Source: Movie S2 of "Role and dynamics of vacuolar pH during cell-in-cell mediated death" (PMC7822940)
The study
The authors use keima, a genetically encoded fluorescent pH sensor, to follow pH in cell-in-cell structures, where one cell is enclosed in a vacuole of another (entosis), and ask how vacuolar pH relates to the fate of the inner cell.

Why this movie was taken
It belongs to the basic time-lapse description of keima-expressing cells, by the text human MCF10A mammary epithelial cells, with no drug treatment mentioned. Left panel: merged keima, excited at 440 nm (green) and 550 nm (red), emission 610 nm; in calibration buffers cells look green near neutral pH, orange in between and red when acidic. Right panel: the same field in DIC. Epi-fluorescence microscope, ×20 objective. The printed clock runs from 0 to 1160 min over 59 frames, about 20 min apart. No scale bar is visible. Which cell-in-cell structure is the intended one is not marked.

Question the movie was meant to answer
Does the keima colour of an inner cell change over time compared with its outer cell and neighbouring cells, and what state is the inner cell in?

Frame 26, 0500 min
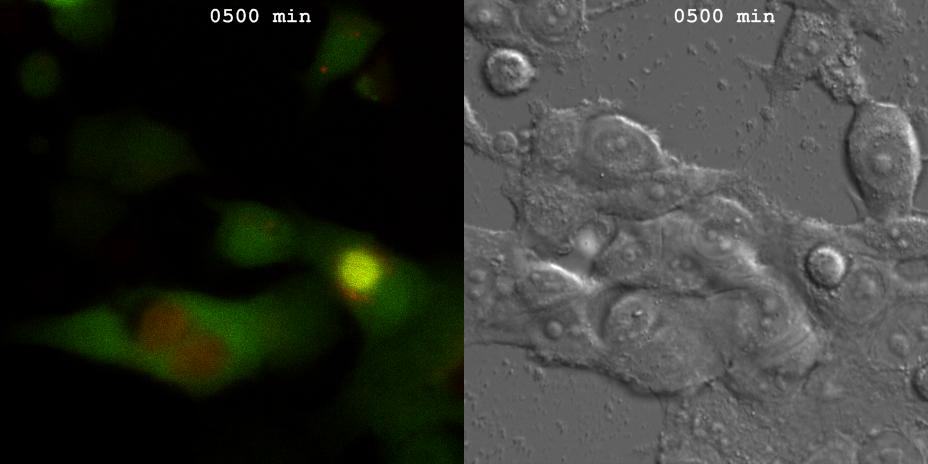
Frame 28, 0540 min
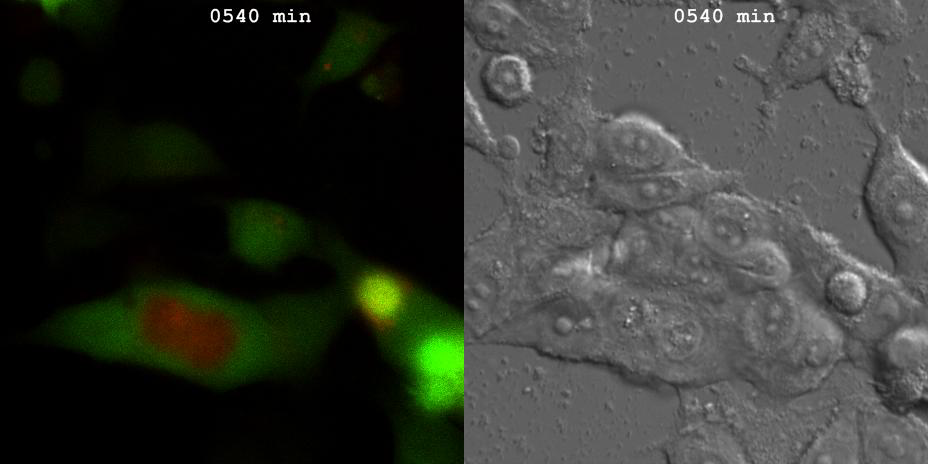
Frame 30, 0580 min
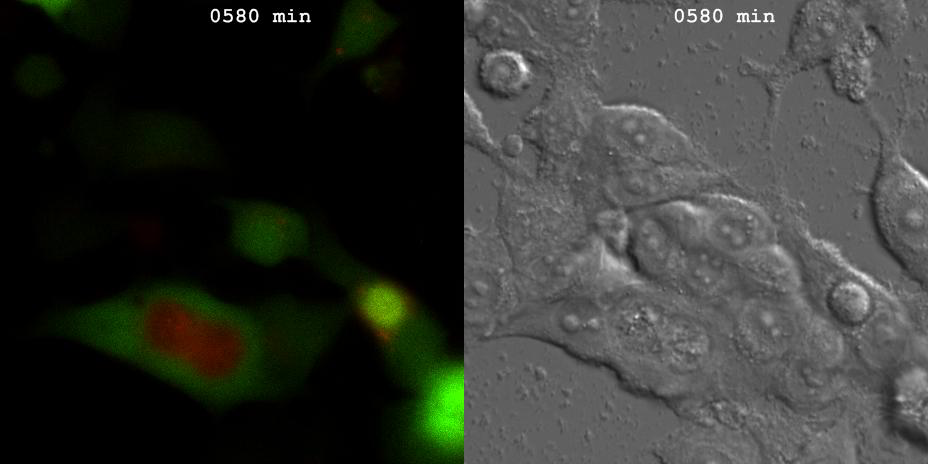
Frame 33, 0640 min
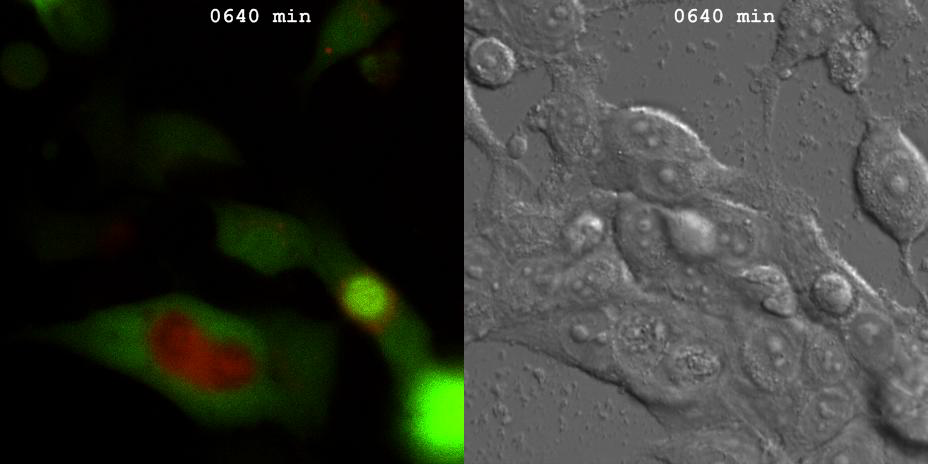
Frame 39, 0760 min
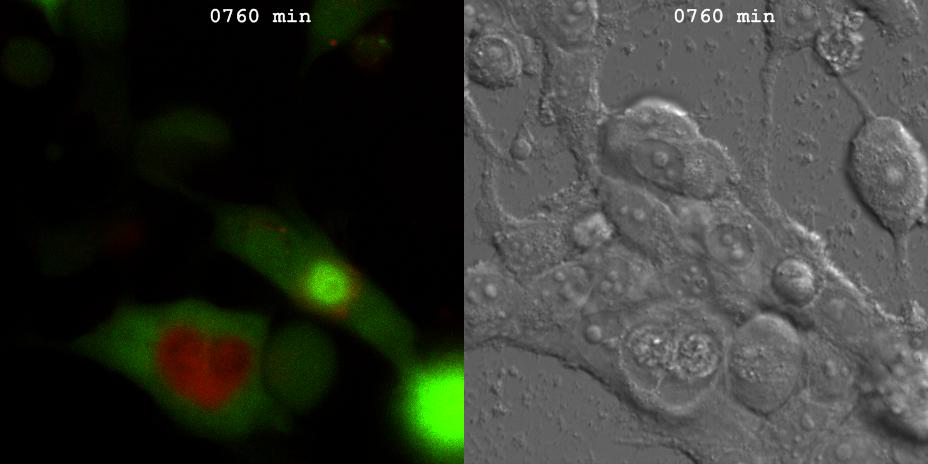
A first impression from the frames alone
A strongly acidified inner corpse returns to near-neutral pH and stays intact for about 12 hours beside acidic host granules. Seen: the corpse's keima is strongly acid-shifted at 380-440 min, rebounds within one interval by 460 min, approaches its host's ratio by about 760 min and drifts only slightly back afterwards. Acidic granules stay against it throughout. The sphere is narrowest and most refractile at its acid peak, then widens and loses refractility as it neutralises, so pH and apparent hydration change together. Known: entotic vacuoles usually mature toward acidic, degradative compartments. Inference: the vacuole membrane leaked, V-ATPase delivery failed, or a sealed corpse was buffered or separated from an acidic rim. The corpse would then be in a stalled, non-degradative state. Acidic granules elsewhere do not rebound, which argues against an illumination change.

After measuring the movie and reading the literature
A swallowed cell turns acid-coloured, then reverts
One cell trapped inside another took on an acid sensor colour for about an hour and over about five hours returned to its host's near-neutral colour while staying intact, although the paper says live trapped cells stay neutral-coloured throughout.

What cannot be tested comes first: there are no raw channels, in-place calibration, or viability, membrane-damage or pump markers, so cause and state of this cell are open. The count is one inner cell of two in this movie, and none in five other movies.

The cells are MCF7 (legend). One inner body, the bean, becomes deeply acidic and stays so. The finding concerns the other, a small round inner cell.

Its colour change is real. At 179 min it abruptly condensed to a bright, rough-surfaced sphere. Its 550/440 display ratio rose from 0.25 to 0.8 by 300 min, eased to 0.53, jumped to 1.55 at 380 min and at least 1.84 at 400 min, halved to 0.97 at 460 min, and met the host's 0.4-0.5 by 660-760 min before drifting to 0.60 and 0.53. Red is clipped in three peak frames, but not in those either side. Host, neighbours and another cell kept steady ratios while the bean kept acidifying, which excludes lamp or gain changes.

The pH reading is weaker than the colour. In a simple pH shift, green should fall as red rises. It does in the first small excursion (R +26, G -26) and in the bean, but in the large excursion red gained 108 units while green lost 18, and green did not rise between frames 24 and 40 as red fell by 91. A small acid fraction could do this; so could acid material temporarily added to the vacuole. The acidification was also intermediate: about 4.5-fold or more above host, against 20-fold for the bean, and recovery took about five hours, not one interval. Size dips 2-8% and the refractility change may partly be focus.

'Corpse' is unproved. The authors mark this cell live (Fig. S3B). Condensation and lack of a distinct nucleus suggest death; retained protein and host-like ratio suggest survival or a stalled vacuole.

The paper says live inner cells stayed green throughout, citing this movie. That does not hold for this cell at 380-440 min, an interval that the figure's panels skip. Live minima in Fig. 2J may contain the dip, but no reversal is described, and the schematic says pH continues to decline. In Movie S5 one acid corpse loses its red suddenly, a different outcome. An opened MCF7 study describes progressive acidification; searches found no recovery.

In short: one overlooked reversible acid-colour phase in an enclosed cell, probably pH, with cause and viability untested.

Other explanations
Mechanisms, if the pH reversal is real (none tested): 1) vacuole or corpse membrane leak, about 30%: end ratio equals host, fast half-step at 23-24; against, keima retained, recovery takes hours, slight later re-acidification. 2) pump failure, buffering, or no further lysosome delivery, about 30%: slow fall, granules remain outside; no direct evidence. 3) living cell restoring its own pH, about 40%: authors' label, intact body; against, condensation at frame 10.
Not a pH reversal: 4) temporary added red signal, e.g. acid keima-bearing material over, under or within the vacuole, or other 550-excited signal, about 25%: fits red rising threefold with little green loss; against, red is flat across the core and not a rim, though widefield cannot exclude it. 5) Focus, about 10% for colour, about 40% for the DIC change: green would be expected to change with red. 6) Illumination, gain, clipping or bleaching, <5%. Host cytosol overlay: host ring R 10-20, too weak.

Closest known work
Nearest opened: PMC7822940 (source): same cell, called live and green; pH declines with death. Left as new: a transient acid-colour phase with recovery in this one cell.
PMC5624876 (opened, passages): MCF7/A431 entosis; inner cell shrinks, cytoplasm then whole vacuole acidify. Differs: progressive; no recovery in passages read.
Not opened, abstracts only: PMC9184625 (phagosomes failing to fully acidify or digest corpses without TRPM7; no acidify-then-recover mentioned); PMC11024195 (ratiometric probe of corpse acidification); PMC7563411 (internalised cells can stay viable and leave).

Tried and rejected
Global 550 gain change (controls steady); red clipping as sole cause (adjacent frames unclipped); acid rim over a neutral core (flat red core profile); matching event in five other movies (none). Reciprocal 440/550 exchange was looked for: present in the first small excursion, absent in the large one. No absolute pH: merged 8-bit display, unknown scaling.

